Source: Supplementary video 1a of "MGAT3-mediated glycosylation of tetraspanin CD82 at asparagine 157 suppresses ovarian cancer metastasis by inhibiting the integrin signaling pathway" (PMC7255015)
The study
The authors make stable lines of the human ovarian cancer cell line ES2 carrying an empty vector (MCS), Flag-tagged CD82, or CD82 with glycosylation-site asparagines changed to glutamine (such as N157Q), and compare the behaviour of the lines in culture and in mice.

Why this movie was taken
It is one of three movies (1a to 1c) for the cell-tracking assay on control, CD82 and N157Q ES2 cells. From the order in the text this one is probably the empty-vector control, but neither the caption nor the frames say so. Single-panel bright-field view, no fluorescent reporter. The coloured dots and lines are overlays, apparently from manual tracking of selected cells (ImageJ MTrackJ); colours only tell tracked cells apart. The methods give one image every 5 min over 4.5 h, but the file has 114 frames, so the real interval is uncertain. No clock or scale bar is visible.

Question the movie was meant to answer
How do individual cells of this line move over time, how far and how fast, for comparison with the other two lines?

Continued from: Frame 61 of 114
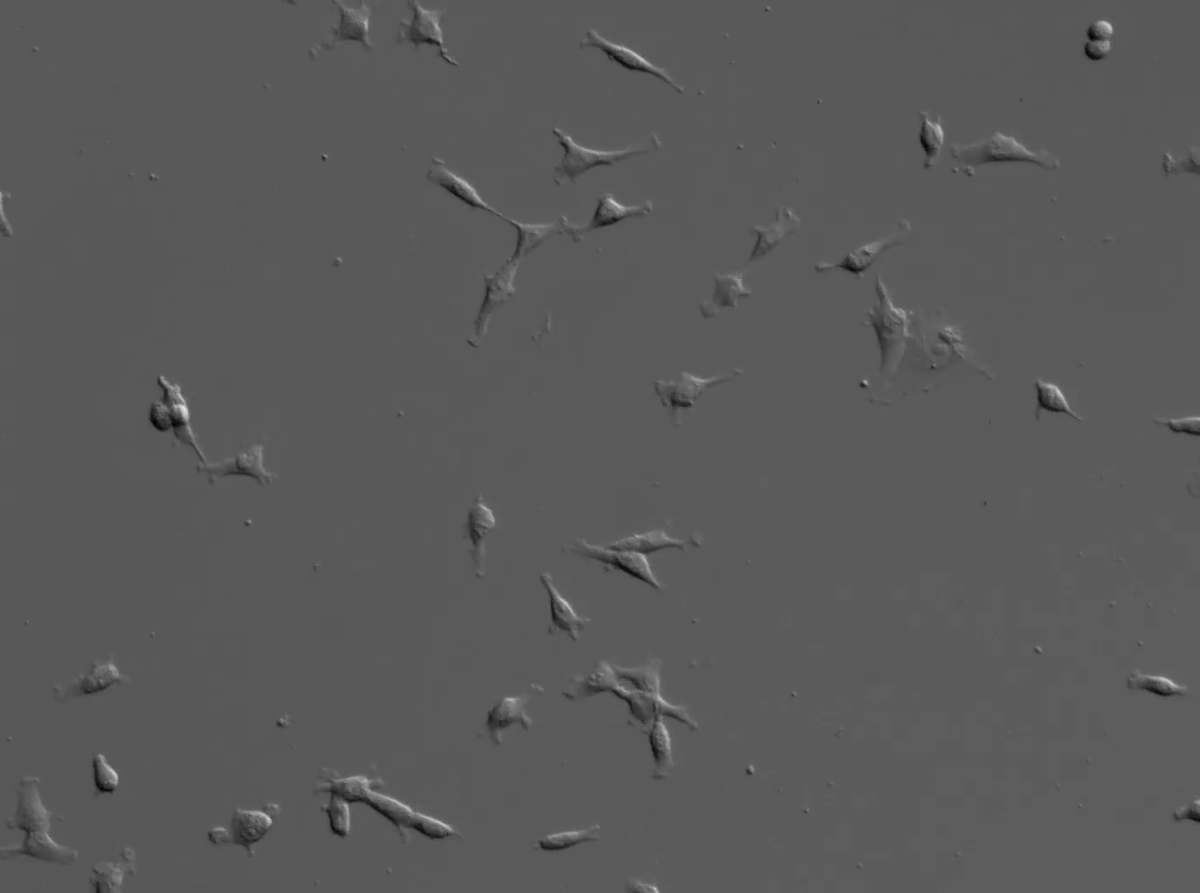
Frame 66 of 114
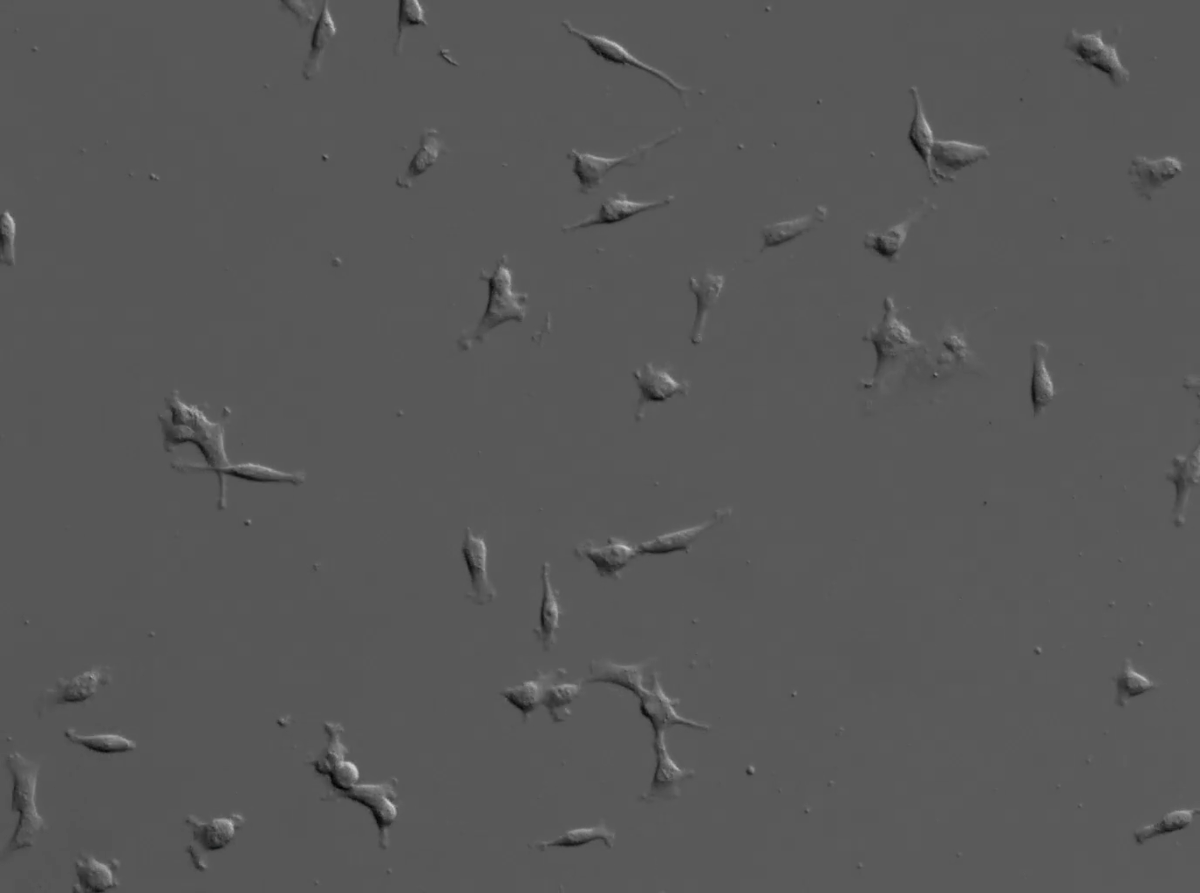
The daughter pairs of these ES2 cells are now regaining grip. The pair on the left neighbour flattens from about frame 63. The upper-right pair stays round through 64 and spreads by 65–66, about eight frames after cleaving, so re-adhesion, probably by new integrin contacts, is the slower step. A cell in the bottom chain becomes a sphere by 63 and stays round, possibly entering mitosis.

Rear release takes two forms. In the branched group, the far cell's long strand gives way between 61 and 62, and the cell recoils into a compact body before re-elongating, as expected if stored tension drops at once. At the top edge, a cell instead moves off and leaves a piece of its tail on the substrate, so the adhesions there probably outlasted the membrane.

Contacts keep being exchanged: the branched cell gathers against its lower partner, while the central arc's end cell meets a newcomer by 63–64 and by 66 has parted from the arc.

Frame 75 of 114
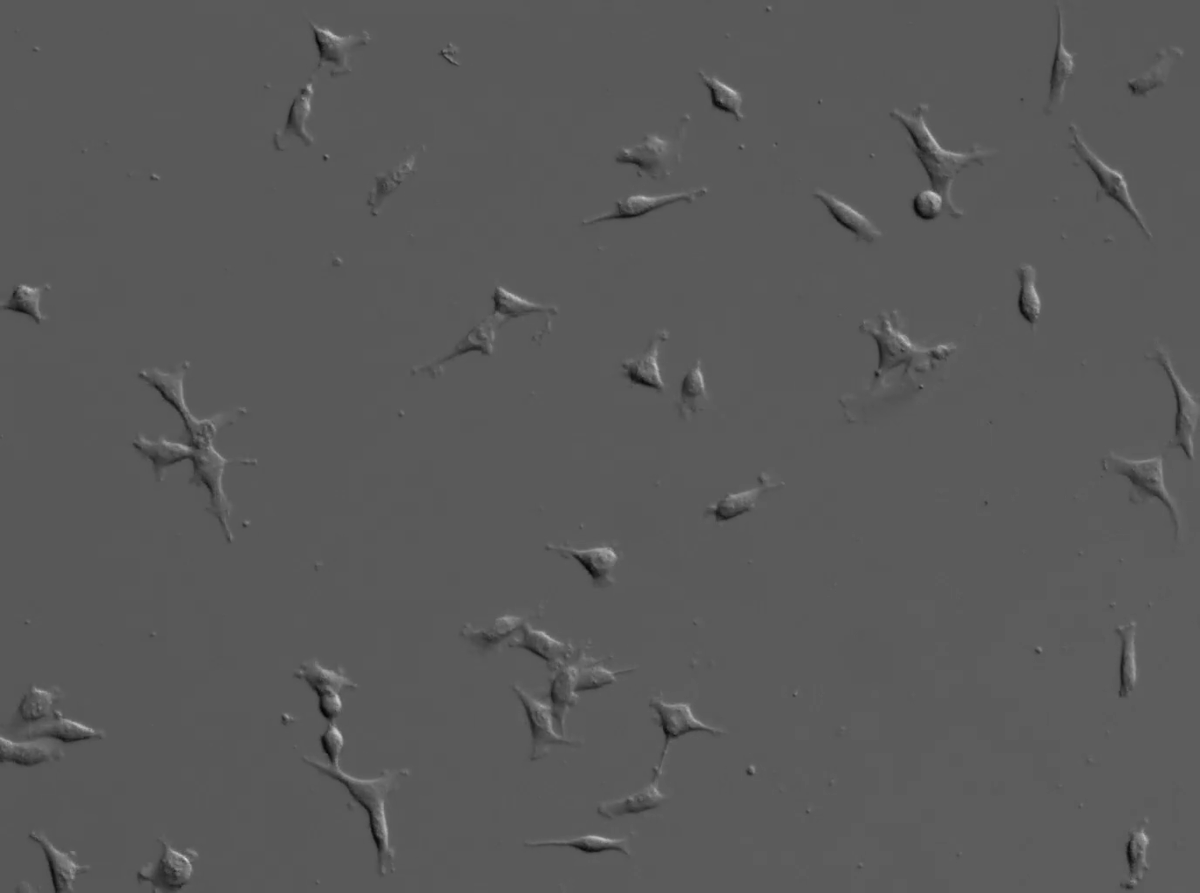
The sphere in the bottom chain of these ES2 cells proves mitotic: round since 63, it cleaves between frames 71 and 72. Its daughters line up along the chain and taper by 75, each touching a neighbour. In other cells, remaining adhesions can orient the spindle, though neighbours may simply have positioned these daughters. By contrast, a spindle above the central group rounds by 69 and respreads undivided by 71, a brief collapse probably from lost adhesion. At the upper right, a cell reaches the branched pair and is spherical by 75, possibly entering mitosis.

Release continues to reshape contacts. The top spindle drops its rear end by 69 and recoils toward its other end. The arc breaks between 69 and 71; its freed cell shortens toward the newcomer group, which also gains the two cells above, while the remaining pair stretches a strand. The upper-right daughters, apparently those cleaved at 56–57, draw apart on a strand and are separate by 75, so they resume independent travel well after re-adhering.

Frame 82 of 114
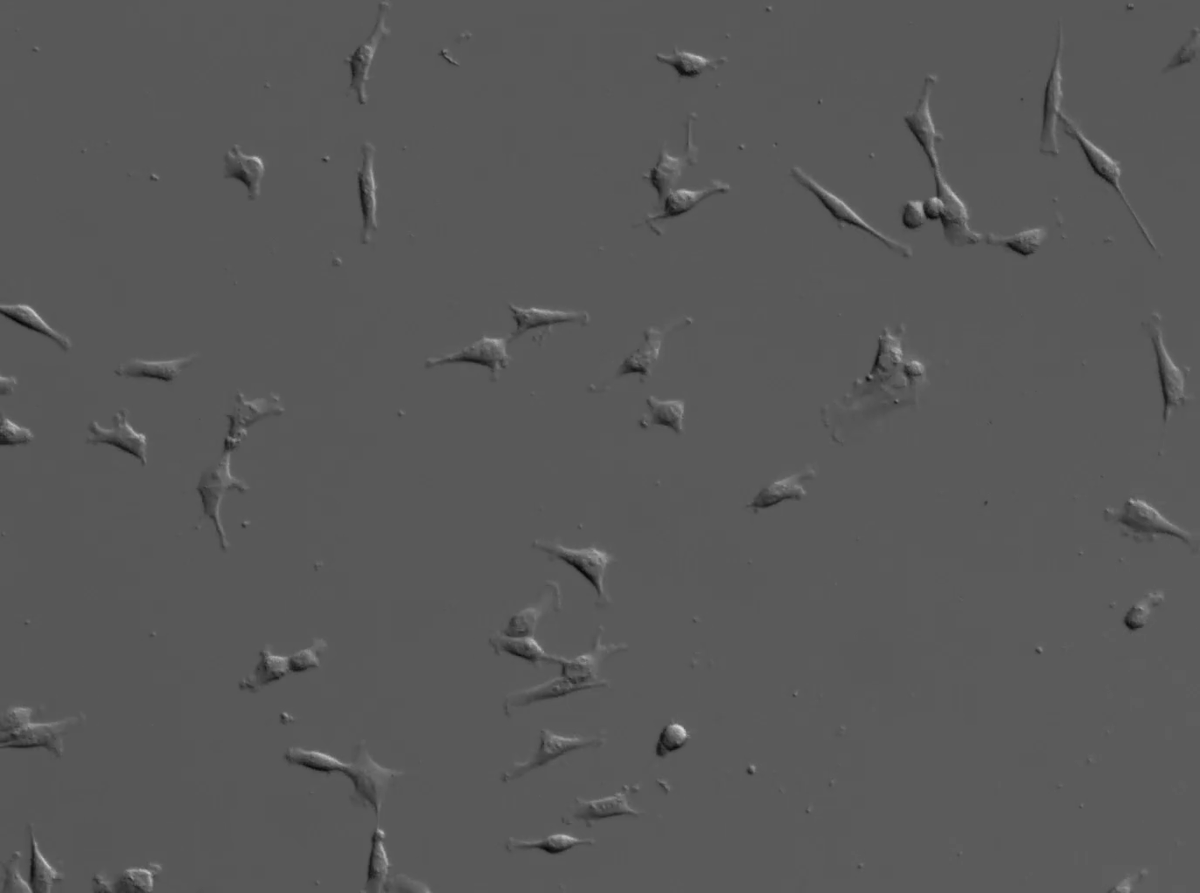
The sphere beside the branched pair of these ES2 cells was mitotic: round at frame 75, it cleaves between 80 and 81. One daughter stays pressed against the neighbour and both are still round at 82, as expected if grip returns after cleavage. The bottom-chain daughters are further along: they part between 76 and 77, about five frames after cleaving, each keeping its outer neighbour, and the lower one becomes a spindle. Adhesion to those neighbours probably outlasted the link between sisters.

Contacts keep turning over. The left branched group sheds one cell by 79 and another between 80 and 81, leaving a pair. The lowest cell of the central group stretches a strand, then departs. Below it, another strand thins to a faint filament that is still just visible at 81; at 82 it is broken and its upper cell, spread one frame earlier, is a sphere. Such fast rounding could be mitotic entry pulling the strand apart or a collapse once the strand failed. Meanwhile, a small cell reaches the branched pair, and the spindle nearby roughly doubles in length with little net travel, again separating elongation from migration.

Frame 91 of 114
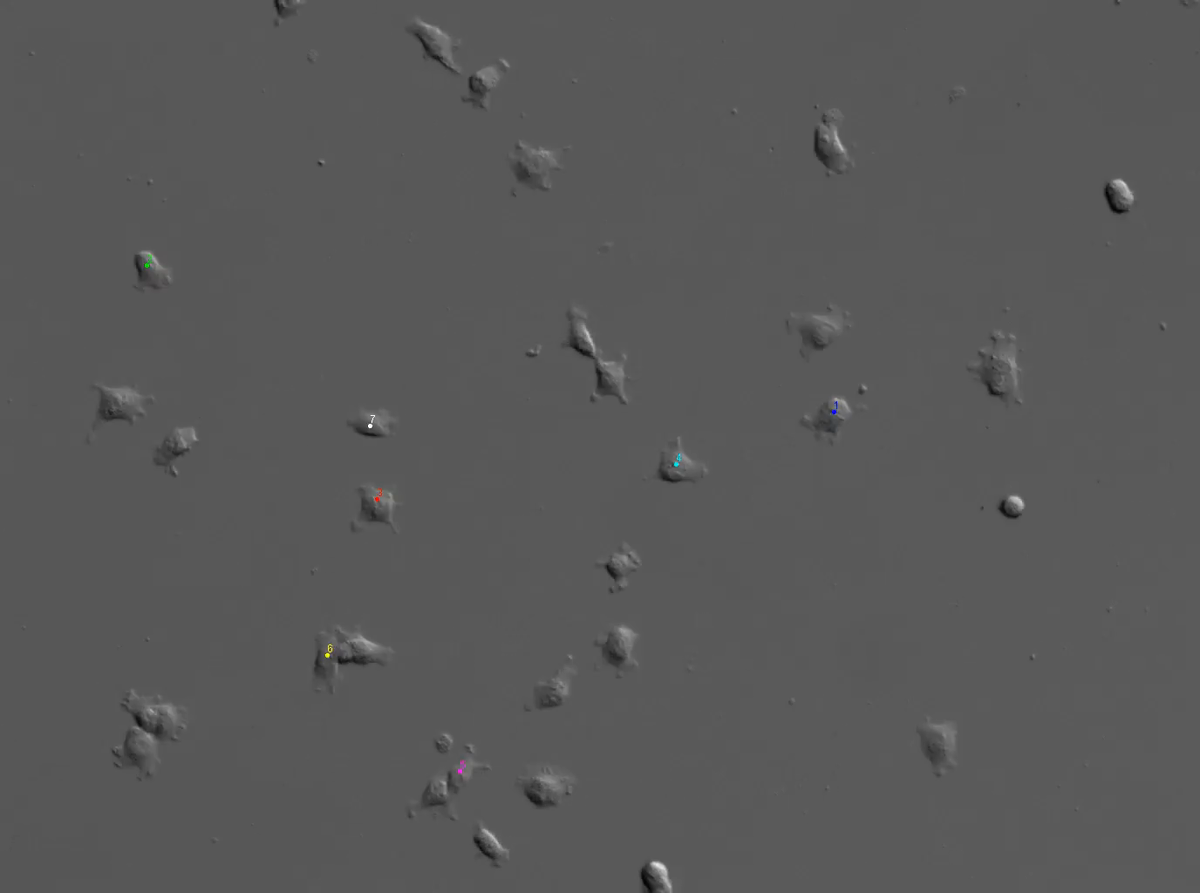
These ES2 cells cluster several mitotic entries up to frame 90. The left cell of the upper-central pair is spherical by frame 85 and cleaves between 88 and 89. A cell in the upper group is round from 85, and one in the central group from 87. The second keeps a strand to its partner, and they are touching by 88, as if residual adhesion drew the weakly gripping sphere in. The isolated sphere from 82 stays round and comes to rest against a neighbour; this favours mitosis over brief recoil, but no division is visible.

Release continues: the branched pair parts between 84 and 85, and the lower-left pair stretches a strand that fails by 88, its freed cell shortening.

Frame 91 is not the next moment in these cells' lives: it is frame 1 again, with the same cells, positions and seven starting points. The sequence has restarted, so mass retraction should not be inferred and the outcomes of the spheres still round at 90 remain unknown.

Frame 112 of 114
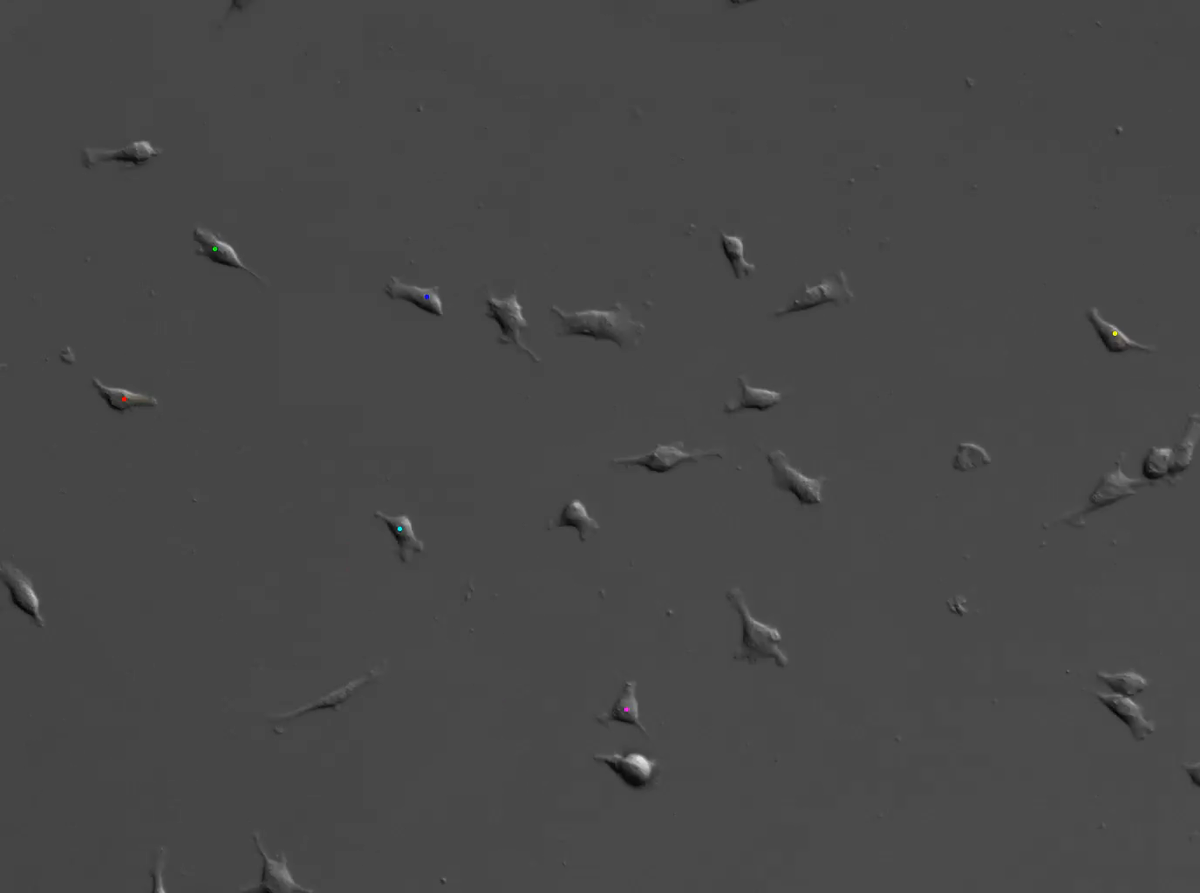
Nothing new happens to these ES2 cells between frames 91 and 111: the rounded cells regain adhesion, the central pair separates, and cells 1, 3 and 7 elongate and start to travel exactly as before, because these frames replay frames 1–21. They are not independent evidence of the same behaviour.

Frame 112 belongs to another culture: it matches the opening of companion movie 1c, which shows another of the three lines (probably N157Q, from the order in the text). Its differences from frame 111 therefore cannot be read as a response over time. Most of these cells are already polarised, many as spindles with tapered ends; several tracked cells have a broad end opposite a narrower one, suggesting a front and rear, though direction is unproven. Most stand alone, with a close pair and a chain near the right edge. Below one tracked cell, a sphere keeps a tapered stub, fitting mitotic entry or partial detachment. A single opening frame cannot separate an effect of the line from attachment time, and speed cannot be judged here.

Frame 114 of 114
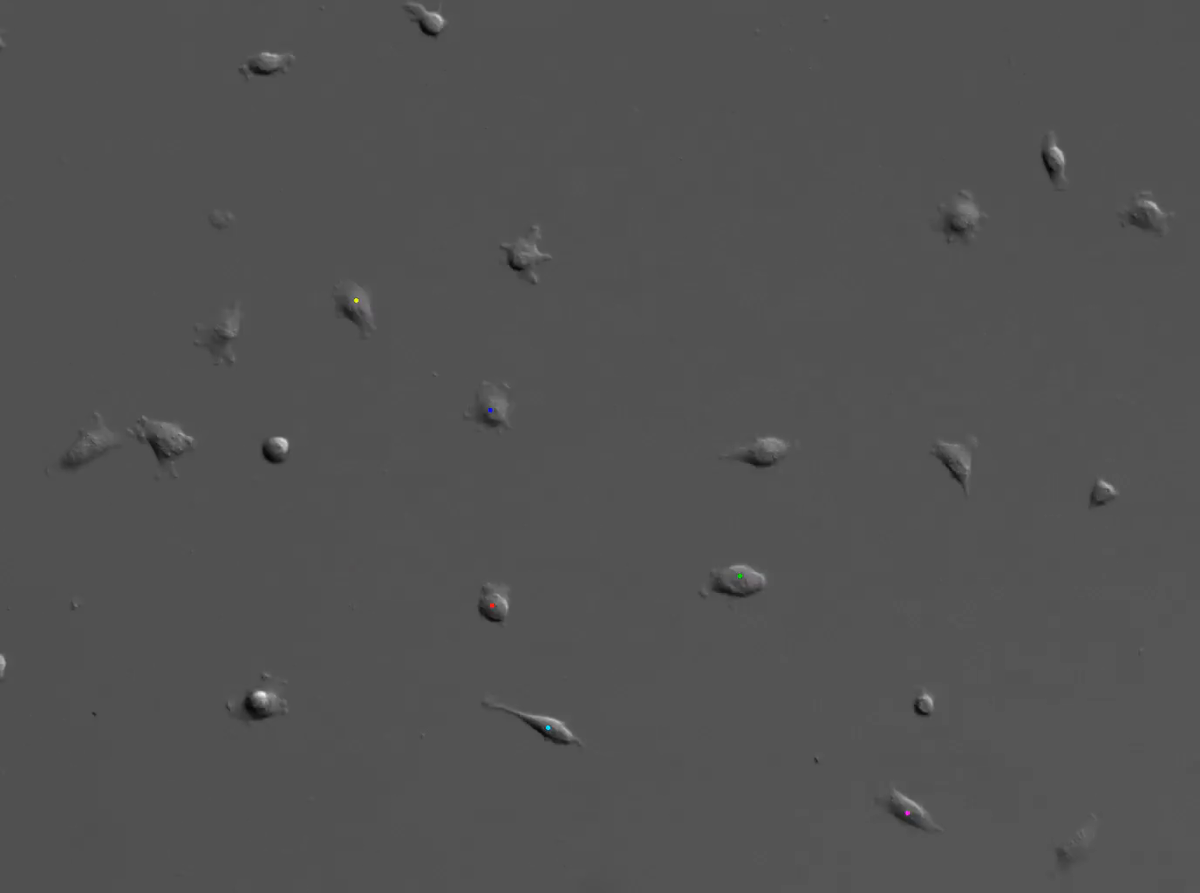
These ES2 cells, from the companion line of movie 1c, show fast edge changes with little travel. Between frames 112 and 113, one imaging interval, the upper-left tracked cell loses most of its thin tail and the tracked cell below it draws in both ends, yet neither body shifts much. The tracked cell above the stubbed sphere also withdraws a lower process. Actomyosin pulling on failing adhesions would explain these retractions, which can come before travel, though none is seen here. Nearby, a compact central cell flattens into a triangle, regaining grip, while a spindle at the left edge draws up into a rounder body. The sphere keeps its stub and remains unresolved.

Frame 114 is another culture again: it matches the opening of companion movie 1b, probably the CD82 line from the order in the text. Many of its cells are compact or have short lobes on several sides, with only a few clear spindles. They may be less spread or less polarised, but a single frame cannot show whether this reflects recent attachment, density or CD82 status. It gives no speed, and the fields' differences are not a response over time.

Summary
These ES2 cells crawl mostly as individuals, in cycles of protrusion, elongation, rear release and re-orientation. Actin protrusion, integrin grip and actomyosin pull probably drive the cycle, though none is labelled. At frame 1, many cells had processes on several sides. By 10, many were two-ended spindles (typical length-to-width ratio up from about 1.5 to 2.2), and by 16 abrupt loss of one end preceded travel in several. By 28, all seven tracked cells had left their starting points, and by 38 several had turned or stalled.

Contacts formed and broke through frame 90 without building a stable sheet. Division interrupted crawling: at least ten cells cleaved between frames 29 and 89 (clearest at 43–44, 46–47, 56–57, 71–72 and 80–81), then regained grip. Most rounded fully first; one divided while still tethered at both ends. Spreading took from about three to more than eight frames after cleavage, and sisters could differ. Other spheres respread undivided.

The film of this culture ends at frame 90. Frames 91–111 replay 1–21, frames 112–113 match the opening of companion movie 1c and frame 114 that of movie 1b, so they are not later stages of one response.

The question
Partly answered. Every tracked cell is motile, but unevenly. By frame 28, net displacement is about two to three starting cell lengths for six cells and just over four for cell 7; by frame 50, when tracking ends, it is about three to four and a half, and nearly six for cell 7. For cells 1–6, net displacement at frame 50 is roughly 0.4–0.7 of the path travelled. Straight runs, as in cells 1 and 3 up to frame 28, alternate with jitter, pauses and sharp turns, so persistence is temporary and varies between cells.

Without a scale bar, distance has no physical units. The companion movies each run 54 frames before repeating, which is 4.5 h at one image per 5 min, so that interval is likely here too; the full 90 frames would then span about 7.5 h. The line's identity is inferred, so this movie alone cannot show what CD82 or its glycosylation does.

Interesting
1. Rear release may limit speed. Cell 1 stalled as a spindle until one end let go (14–15), cell 3 moved off after losing one end (10–12), and one cell left a tail piece behind that is still there at 90. In contrast, losing its partner changed cell 4's pace little, so not every release matters. In other cells, CD82 gave long tails and poor protrusion and retraction [PMC3522597], so adhesion turnover is a plausible place for it to act. Release before travel is fairly certain as a recurring pattern; the molecular cause is not. Test: image paxillin and myosin with traction forces, and mildly inhibit myosin.

2. Neighbours may position dividing cells. In cell 7's group a cell divided along the line of its two tethers (46–47), another's daughters lined up along their chain (71–75), and one sphere shifted onto a neighbour before cleaving (53–55). In other cells, the interphase axis and adhesions can orient division [PMC7521479]. Isolated spheres also divided, so contact is not required. Confidence is low, from few cases. Test: label spindles and retraction fibres, comparing isolated with touching cells.

3. A broad, thin cell at the right shifts only about one cell length from frame 1 to 66, before a neighbour overlaps it. It could be polyploid or senescent. Nearby, one cell stayed round for about 20 frames (38–58) and respread undivided, which could be detachment or failed mitosis, one route to polyploidy. Both readings are guesses. Test: stain DNA and senescence markers after tracking.

